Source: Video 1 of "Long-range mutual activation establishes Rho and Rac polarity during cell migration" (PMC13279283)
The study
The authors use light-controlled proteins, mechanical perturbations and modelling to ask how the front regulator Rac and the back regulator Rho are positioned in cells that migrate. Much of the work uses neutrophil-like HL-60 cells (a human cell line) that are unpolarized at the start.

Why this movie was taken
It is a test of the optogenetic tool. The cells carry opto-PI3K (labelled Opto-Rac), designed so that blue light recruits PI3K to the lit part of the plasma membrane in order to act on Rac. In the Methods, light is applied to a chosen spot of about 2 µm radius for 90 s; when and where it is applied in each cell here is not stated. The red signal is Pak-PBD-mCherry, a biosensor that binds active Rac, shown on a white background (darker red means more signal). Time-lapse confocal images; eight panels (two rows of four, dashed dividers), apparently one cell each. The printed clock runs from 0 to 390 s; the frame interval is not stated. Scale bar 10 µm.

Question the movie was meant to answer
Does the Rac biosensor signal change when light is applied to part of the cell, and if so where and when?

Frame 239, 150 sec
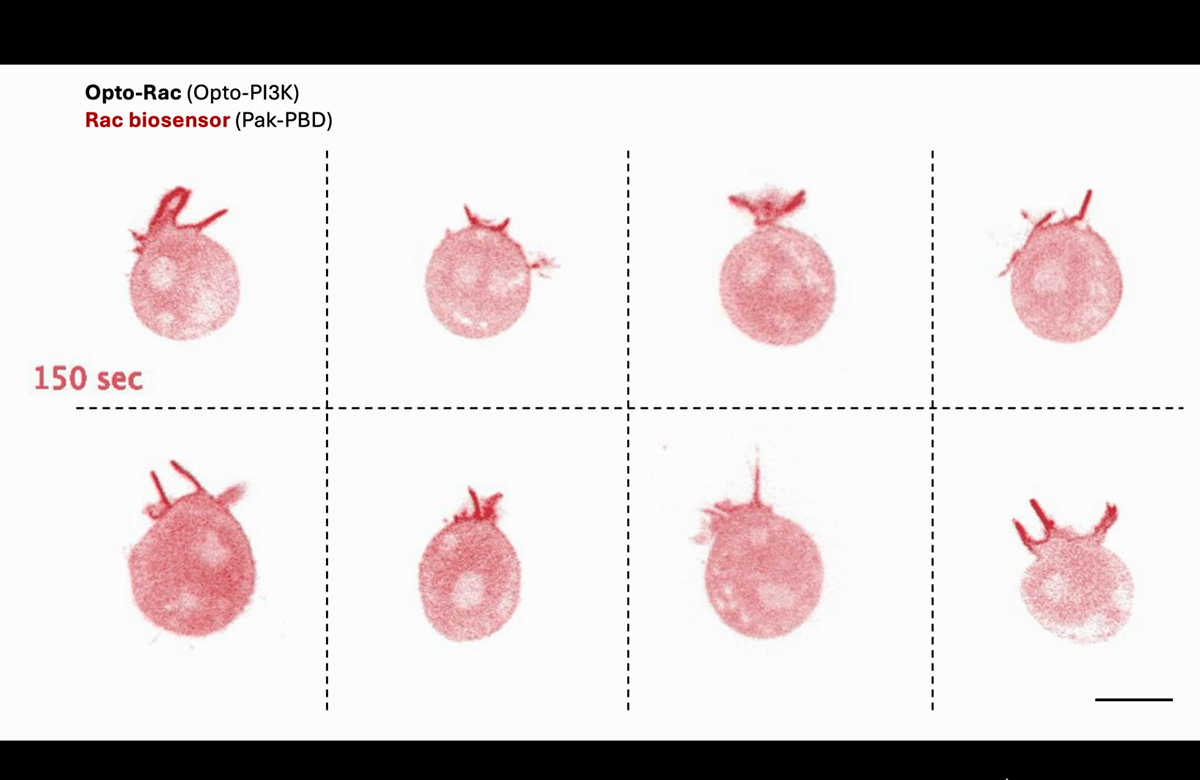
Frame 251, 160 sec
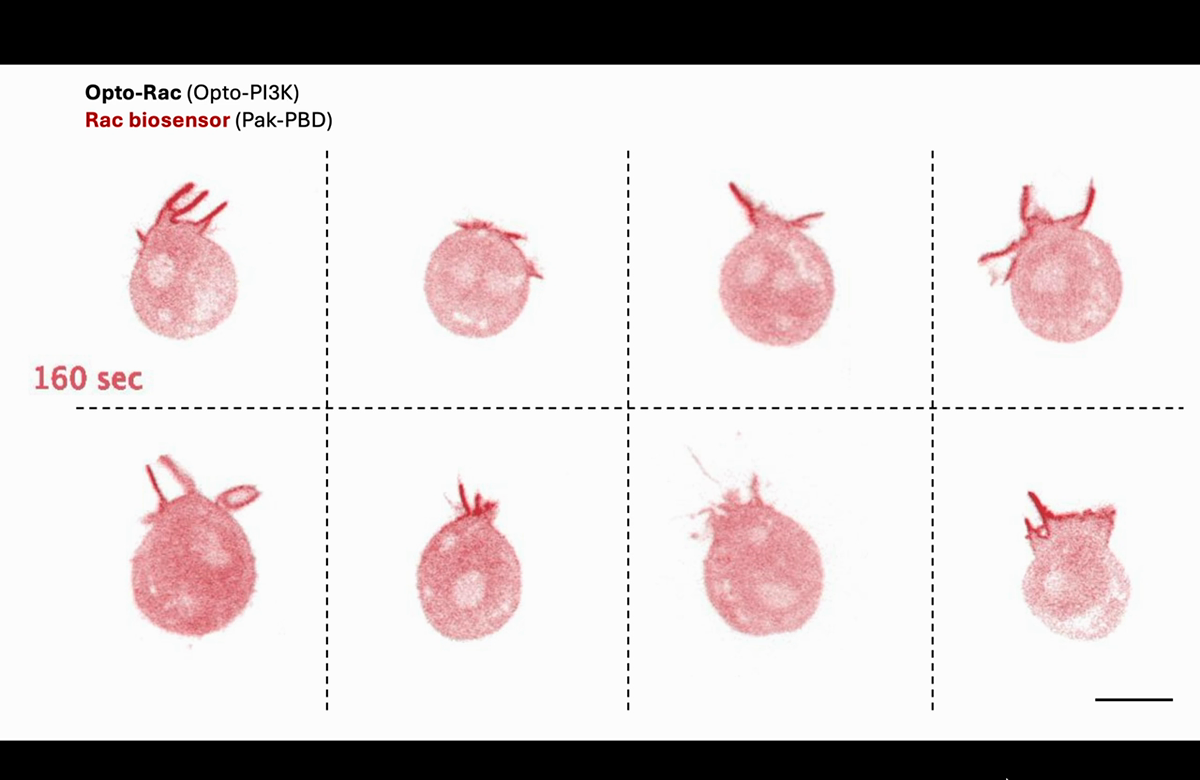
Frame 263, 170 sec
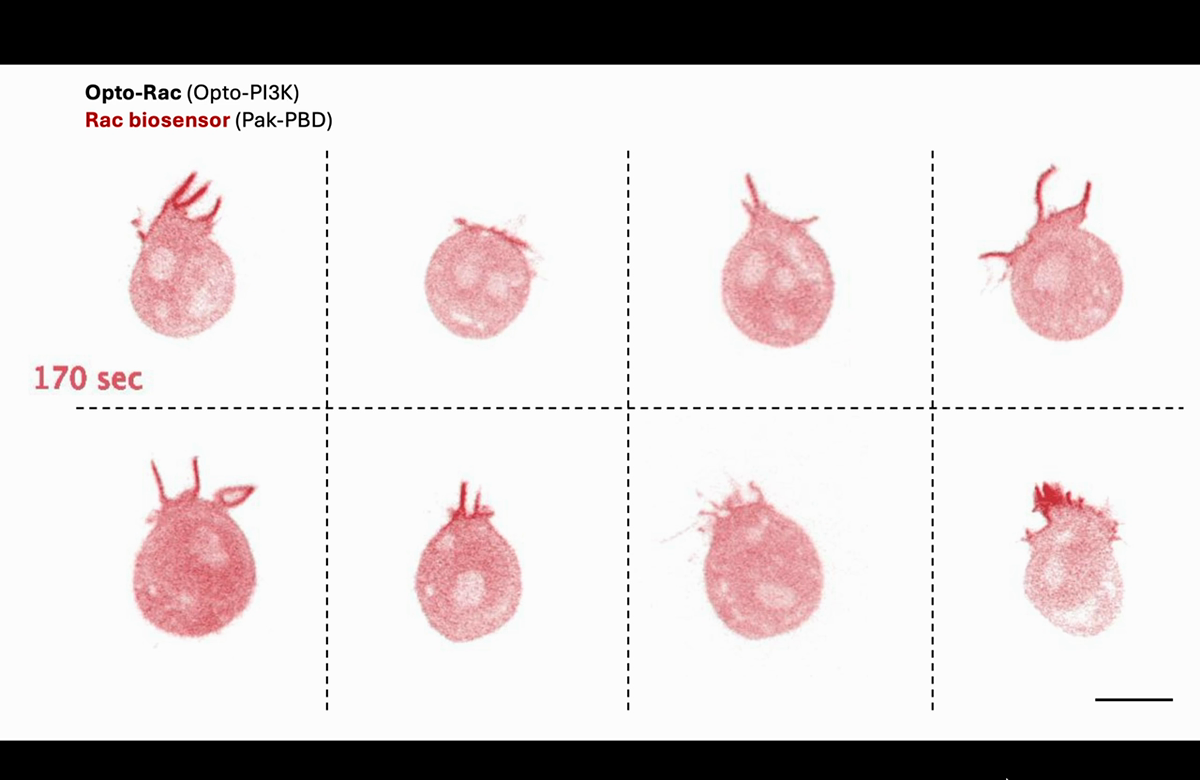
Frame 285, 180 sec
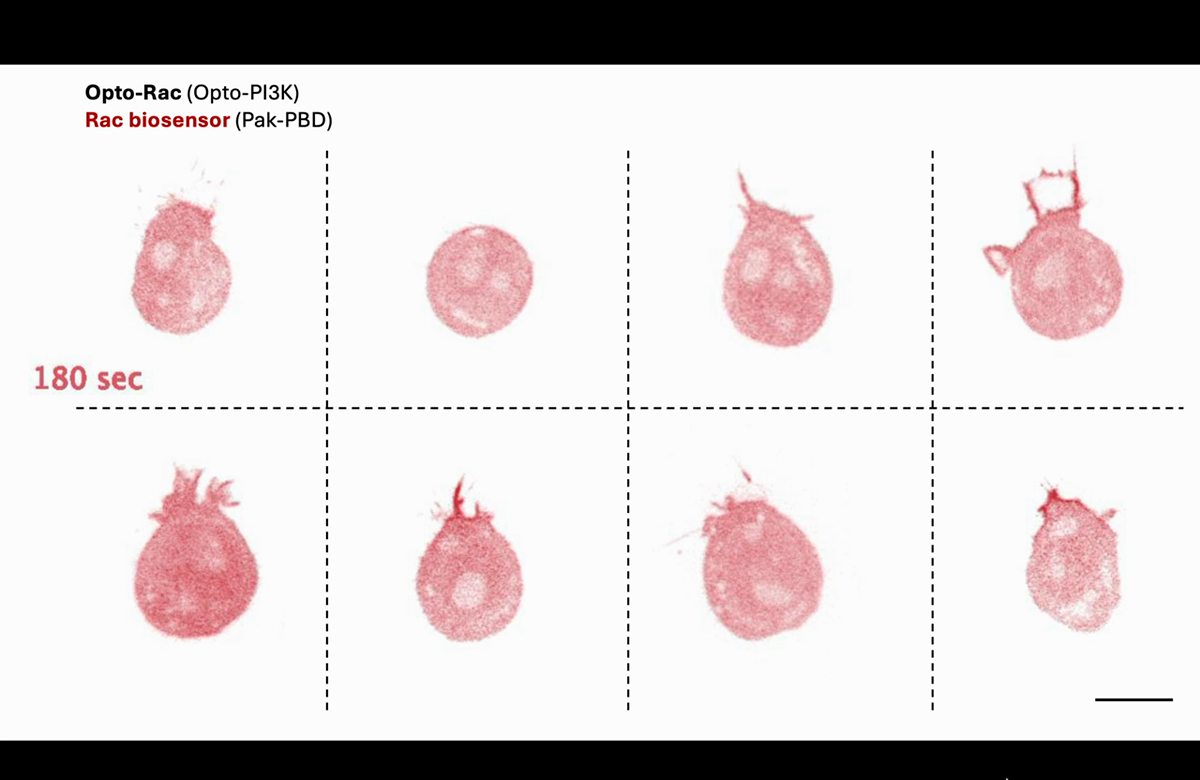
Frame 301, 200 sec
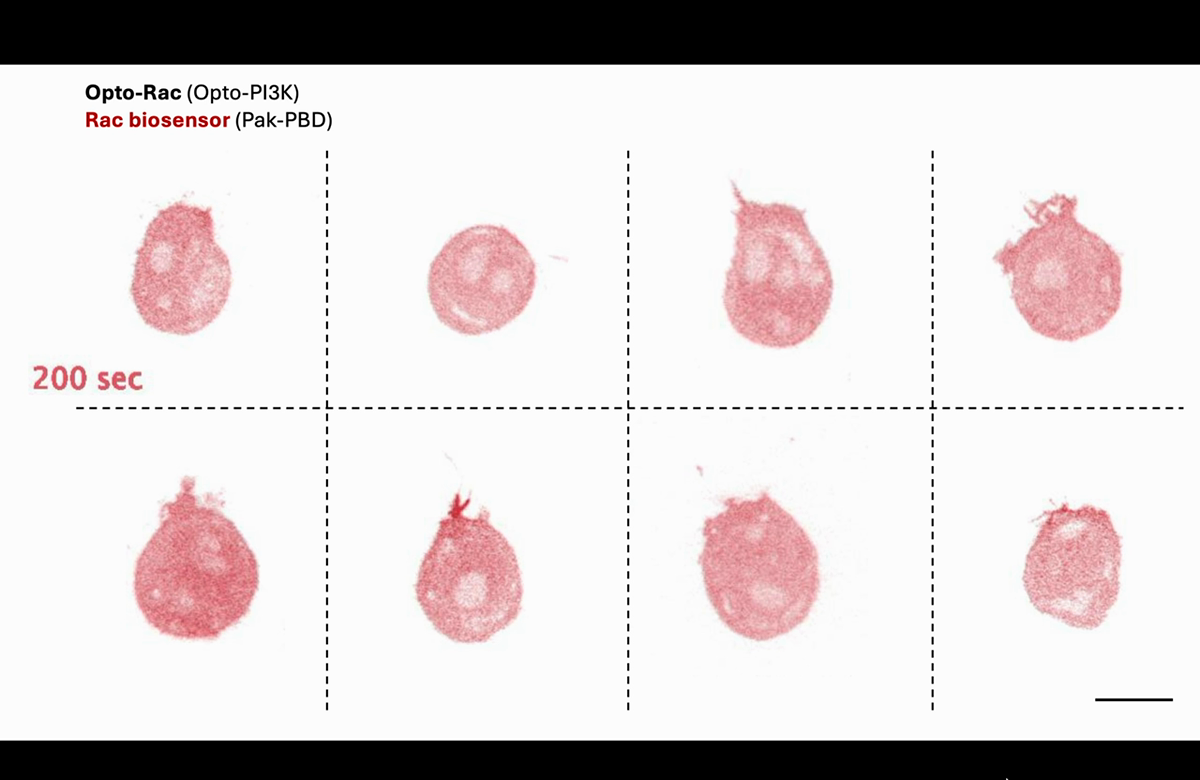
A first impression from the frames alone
Protrusions lose Pak-PBD density before they lose their height. Frames: at 170 s the lower-left cell has dense rods; by 180-190 s projections still stand tall but are broad and close to cytosol in density. The fourth top-row loop also pales by 190 s while still extended, then crumples by 200 s. Inference: if sensor-rich arms were only folded or thin membrane, density should persist while the structure does. A pale but standing structure suggests sensor release, so Rac inactivation probably precedes mechanical collapse. This bears on the movie's main ambiguity, signal versus folding. Alternatively, a sheet seen edge-on at 170 s was sliced more obliquely, or filled with cytoplasm, by 190 s.

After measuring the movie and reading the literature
Some light-induced protrusions fade before they shrink
After the light goes off, the bright active-Rac sensor signal fades from cell protrusions; in 4 of 8 cells the fading starts while the protrusion is still standing, in 2 the protrusion shrinks first, and in 2 the order is unclear.

The test that would settle this, sensor divided by membrane marker in the same arm, cannot be run: no membrane channel accompanies the Rac sensor here, nor in a comparable experiment in the four other movies opened.

Blue light is on from about 40 to 130 s, and the lit side throws out thin sheets and rods rich in the Rac sensor. The reader claimed that these lose sensor while still standing, and inferred that Rac switches off before collapse.

What is seen: in 4 of 8 cells (3, 4, 5, 7) density falls while height holds or rises. In 2 (6, 8) the protrusions shorten while still dense, and 2 (1, 2) do not decide. This was judged by eye, and 4 against 2 is within chance. The clearest arms are the lower-left cell's left rod, 1.63 to 1.03 times cytosol between frames 256 and 280 at constant width, with cell height 41 to 37 px; the fourth top cell's right arm, 2.54 to 1.97 with height 38 to 41 px; and the third top cell's spike, 2.23 to 1.03 by frame 292 with height 42 to 34 px. The cell bodies brighten slightly, so this is not bleaching.

What went against the claim: the broad, pale forms the reader chose, at about 190 s, have already lost a third to a half of their height. One arm paled through oblique slicing and darkened again in the next image. The third top cell's spike and the fourth top cell's left arm narrow as they first dim. Cell 3 density fluctuates, cell 7 once shortened at constant density, and a few late spikes are brighter than cytosol.

Oblique slicing should widen an arm and keep its integral. In the other scanned arms the integral falls without widening. That means less sensor, or less membrane in the plane; these two cannot be separated here. Rac decay is my preferred cause for those four cells, but it is inferred, and that it drives collapse is untested.

The paper plots the sensor decay (Fig. 1d, Extended Data Figs. 1C, 8A) on the cell outline. I found no comparison with protrusion height in the passages read; the Supplementary Information PDF and Extended Data Fig. 2 were not opened. The nearest paper, PMC10553818, shows Pak-PBD is transient under sustained PI3K in latrunculin-treated HL-60 cells. Fibroblast work ties Rac loss to slowing or retraction, and light-driven Rac sheets collapse when light stops.

What remains new is small: the order within arms in half of eight cells. Co-imaging CellMask would decide it.

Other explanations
1. Oblique slicing of a sheet. Shown once: cell 5 right arm, frame 256, broad and pale with unchanged integral, dark again at 268. Against it as general cause: the other scanned arms lose integral without widening. About 10% as sole explanation.
2. Arms thinning, or sheets leaving the focal plane so that less membrane is in it. For: cell 3 spike narrows 1.17 to 0.84 um and cell 4 left arm 1.14 to 0.78 at the first dimming step. Against: cell 5 left rod and cell 4 right arm dim at constant width, but thinning below resolution would look the same. Not excluded without CellMask. About 30%.
3. Cytoplasm filling the base. Likely at about 190 s (sensor equals cytosol, broad, shorter); can coexist with Rac decay. About 5% as sole explanation of the earlier dimming.
4. Bleaching: rejected, body brightens. Colour clipping: hides early dimming rather than making it.

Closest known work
Nearest: PMC10553818 (opened, passages): opto-PI3K with Pak-PBD in HL-60; Pak-PBD is transient under sustained PI3K in latrunculin-treated cells. Same tool, sensor and cell line; the passages read do not follow protrusion height. Left as new: only the within-arm order in 4 of 8 cells.
PMC4766498 (opened, passages): fibroblasts; edge Rac1 stays on in stalling and switches off with retraction. Same order question, FRET sensor, loss coincides with retraction.
PMC8942371 (opened, passages): Rac1-GTP falls during protrusion to a nadir at maximum protrusion velocity, before slowing. Same kind of lead, spontaneous cycles.
PMC10724141 (opened, passages): Rac sensor with cytosolic volume marker; no significant delay between Rac and edge velocity. Has a control missing here.
PMC8042924 (opened, passages): photoactivated-Rac1 sheets collapse when light stops; no active-Rac readout in the passages read.
PMC12874148 (search listing only): model of Rac negative feedback.

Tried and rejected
Automatic half-decay times of density and height: unreliable because small late spikes reset height; series were read by eye instead, a post-hoc judgement. AnillinRBD protrusions in Video 2 as stand-in volume marker: mostly about 0.5-2 times cytosol, with outliers to 3.6 from segmentation and cortical patches; too noisy, and itself a Rho sensor. Rictor-knockout CellMask movie: membrane imaged but no Rac sensor. First frame-difference and half-time scripts failed and were rerun.

